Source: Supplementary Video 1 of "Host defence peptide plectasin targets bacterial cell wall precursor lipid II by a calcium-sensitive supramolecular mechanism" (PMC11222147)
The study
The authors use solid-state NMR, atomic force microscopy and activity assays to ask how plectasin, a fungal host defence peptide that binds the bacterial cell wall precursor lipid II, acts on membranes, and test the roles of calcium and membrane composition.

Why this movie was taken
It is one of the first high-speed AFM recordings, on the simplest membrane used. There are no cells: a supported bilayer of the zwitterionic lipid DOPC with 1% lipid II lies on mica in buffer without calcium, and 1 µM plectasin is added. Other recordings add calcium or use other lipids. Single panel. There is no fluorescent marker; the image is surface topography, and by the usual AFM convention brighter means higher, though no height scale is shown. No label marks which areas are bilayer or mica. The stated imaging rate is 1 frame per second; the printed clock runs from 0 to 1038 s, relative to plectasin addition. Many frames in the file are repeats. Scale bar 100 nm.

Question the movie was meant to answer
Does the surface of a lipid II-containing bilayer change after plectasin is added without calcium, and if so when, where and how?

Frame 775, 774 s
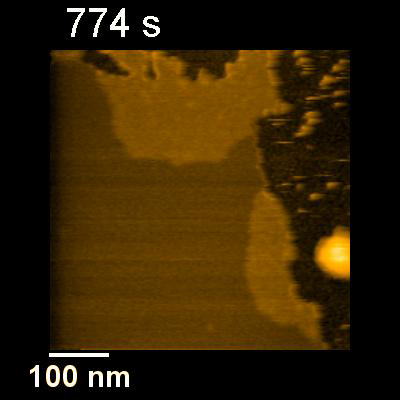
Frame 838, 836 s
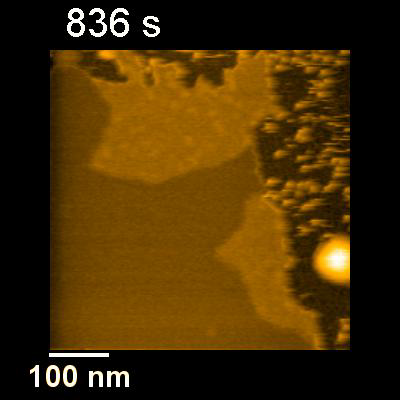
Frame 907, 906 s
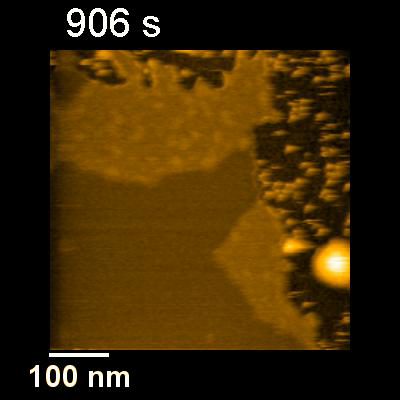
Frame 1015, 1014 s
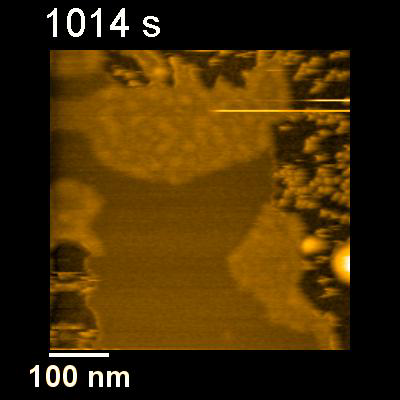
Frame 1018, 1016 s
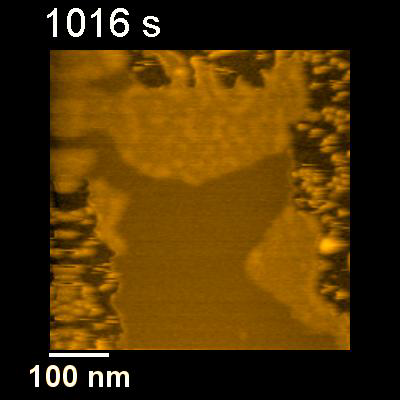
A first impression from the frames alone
One raised domain turns bumpy well before the other under the same tip. Seen: at about 800-890 s the corner domain carries discrete round bumps, while the smaller patch, raised and scanned in the same frames, stays nearly smooth. The patch shows only weak texture by about 950-1010 s. The summary left a tip change as an explanation for the texture, but a sharper tip should reveal it in both domains at once. Inference: the texture is a local state of the domain, so the raised phase probably matures into clusters at different times in different domains, perhaps depending on size, composition or connection to a wider supply. Established: other work describes extended plectasin-lipid II assemblies, so a precursor phase that later clusters is plausible.

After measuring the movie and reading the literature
Two plectasin patches roughen to different degrees
In one recording of a calcium-free membrane, the larger of two smooth raised patches seen after adding plectasin grew small round bumps about a minute before the interior of the smaller one and kept taller bumps, while particles on the bare surface beside the smaller patch were also late and sparse, which hints at uneven local supply.

Tests that would settle the cause cannot be run here: there are no raw heights, no washout, and one pair of domains in one recording. What follows is limited to that pair.

A raised sheet spreads from the edges of a DOPC bilayer with lipid II after plectasin is added without calcium. The first reader saw bumps in the large corner domain while the smaller edge patch stayed nearly smooth. The contrast is real but narrower than stated. Ten-second averages show fixed bumps gathering in the corner from 760 s; the patch is smooth to about 830 s and then carries a few weaker ones, mostly on its mica side.

In the interiors, the patch is smoother than 3 of 3 disjoint corner slabs in each time bin from 830 to 1010 s, and from 860 s below all 300 equal-area corner windows. The corner interior rises at about 830 s and the patch interior at about 890 s. Plain bilayer stays flat.

Several measurements go against a clean early-versus-late switch. The interiors do not differ in the claimed direction before 830 s. Near mica, the patch roughens as early and as much as the corner. Whole-domain onsets overlap, low-threshold bump densities do not differ, and regions inside the corner lag each other. The difference is mainly one of bump height and of the interior, with a delay of about a minute.

A tip change alone fits poorly: bilayer noise is constant and the interiors differ in the same frames. Tip sharpness could not be measured. Local age alone fails too.

The most informative new test is on bare mica. Deposits beside the corner cover 24% at 790 s when those beside the patch cover none; at 850 s the values are 29% and 13%. Mica belongs to neither domain, so a shared lag points to local supply or position at least as much as to an internal state of the domain. A tall particle beside the patch may shield that strip. Bumps that bind the sheet selectively, or lie under it, also remain possible.

The paper describes this movie as growth of a sheet 2 nm thick. Extended Data Fig. 7A shows smooth domains at 726 s and bumpy ones at 1039 s. The paper reports heterogeneous, loosely packed sheets without calcium in DOPC/DOPG. Roughness itself is thus known; what was not found described is its late, uneven arrival in DOPC. None of five other movies, all in other conditions, shows such a delay.

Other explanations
1. Tip or feedback change alone: about 7%. For: contrast changes from about 700 s (step 89 to about 55 grey) and mica particles appear at the same time. Against: plain-bilayer SD stays 2.7-3.1, bumps accumulate one by one at fixed places, interiors differ in the same frames. Tip sharpness itself could not be measured, so a contribution to visibility is not excluded.
2. Particles that bind selectively to the sheet or lie under it, rather than clusters formed by it: about 25%, overlapping with supply. For: similar mica deposits at the same time, bumps fixed in place. Against: none on plain bilayer (apart from 2 detections in one bin when the view begins to shift), so binding must be selective. Washout and raw heights would test it; not available.
3. Area, shape or rim effect of the narrow patch: about 5%. The rim hides the patch onset, but equal-area corner windows and distance matching leave the interior difference.
4. Local age alone: not supported. Pixels first raised at 760-840 s reach 5.09 in the corner and 1.86 in the patch at 940-1010 s.
5. Intrinsic domain state (size, composition, connection): about 15%, not separable from position with two domains.

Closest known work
Nearest: PMC11222147 (source, opened): same sheet; heterogeneous rough structure without Ca reported in DOPC/DOPG. New here: in DOPC, the sheet is smooth for minutes and roughens late and unevenly. PMC13139365 (NZ2114, opened in part): dynamic small oligomers without Ca and sheets with Ca on DOPC/DOPG; no smooth-to-bumpy change within a domain in the passages read. PMC9365693 (teixobactin, opened in part): lipid II fibrils join into sheets that later sink, so staged assembly is known; fibrils, not round bumps, and no domain comparison. PMC7725780 and PMC9174238: seen in search only, not opened.

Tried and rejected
Raw roughness: the rim inflates the patch baseline. Its patch-shaped masks gave corner 9.60 (lowest 9.16) vs patch 8.18 at 1000 s but overlap; replaced by equal-area windows and disjoint slabs. Broken-stick onset on whole domains: rim-dominated, shows no delay. Bump counts at 6 grey and 0.07 of the step: no separation of the domains. Edge width as a tip test: spoiled by mica deposits. Mica coverage in fixed boxes: contaminated by domain and tall particle; replaced by a moving boundary. Age alone: rejected. Cannot be run here: raw heights, washout, many domains, a repeat in the same condition.

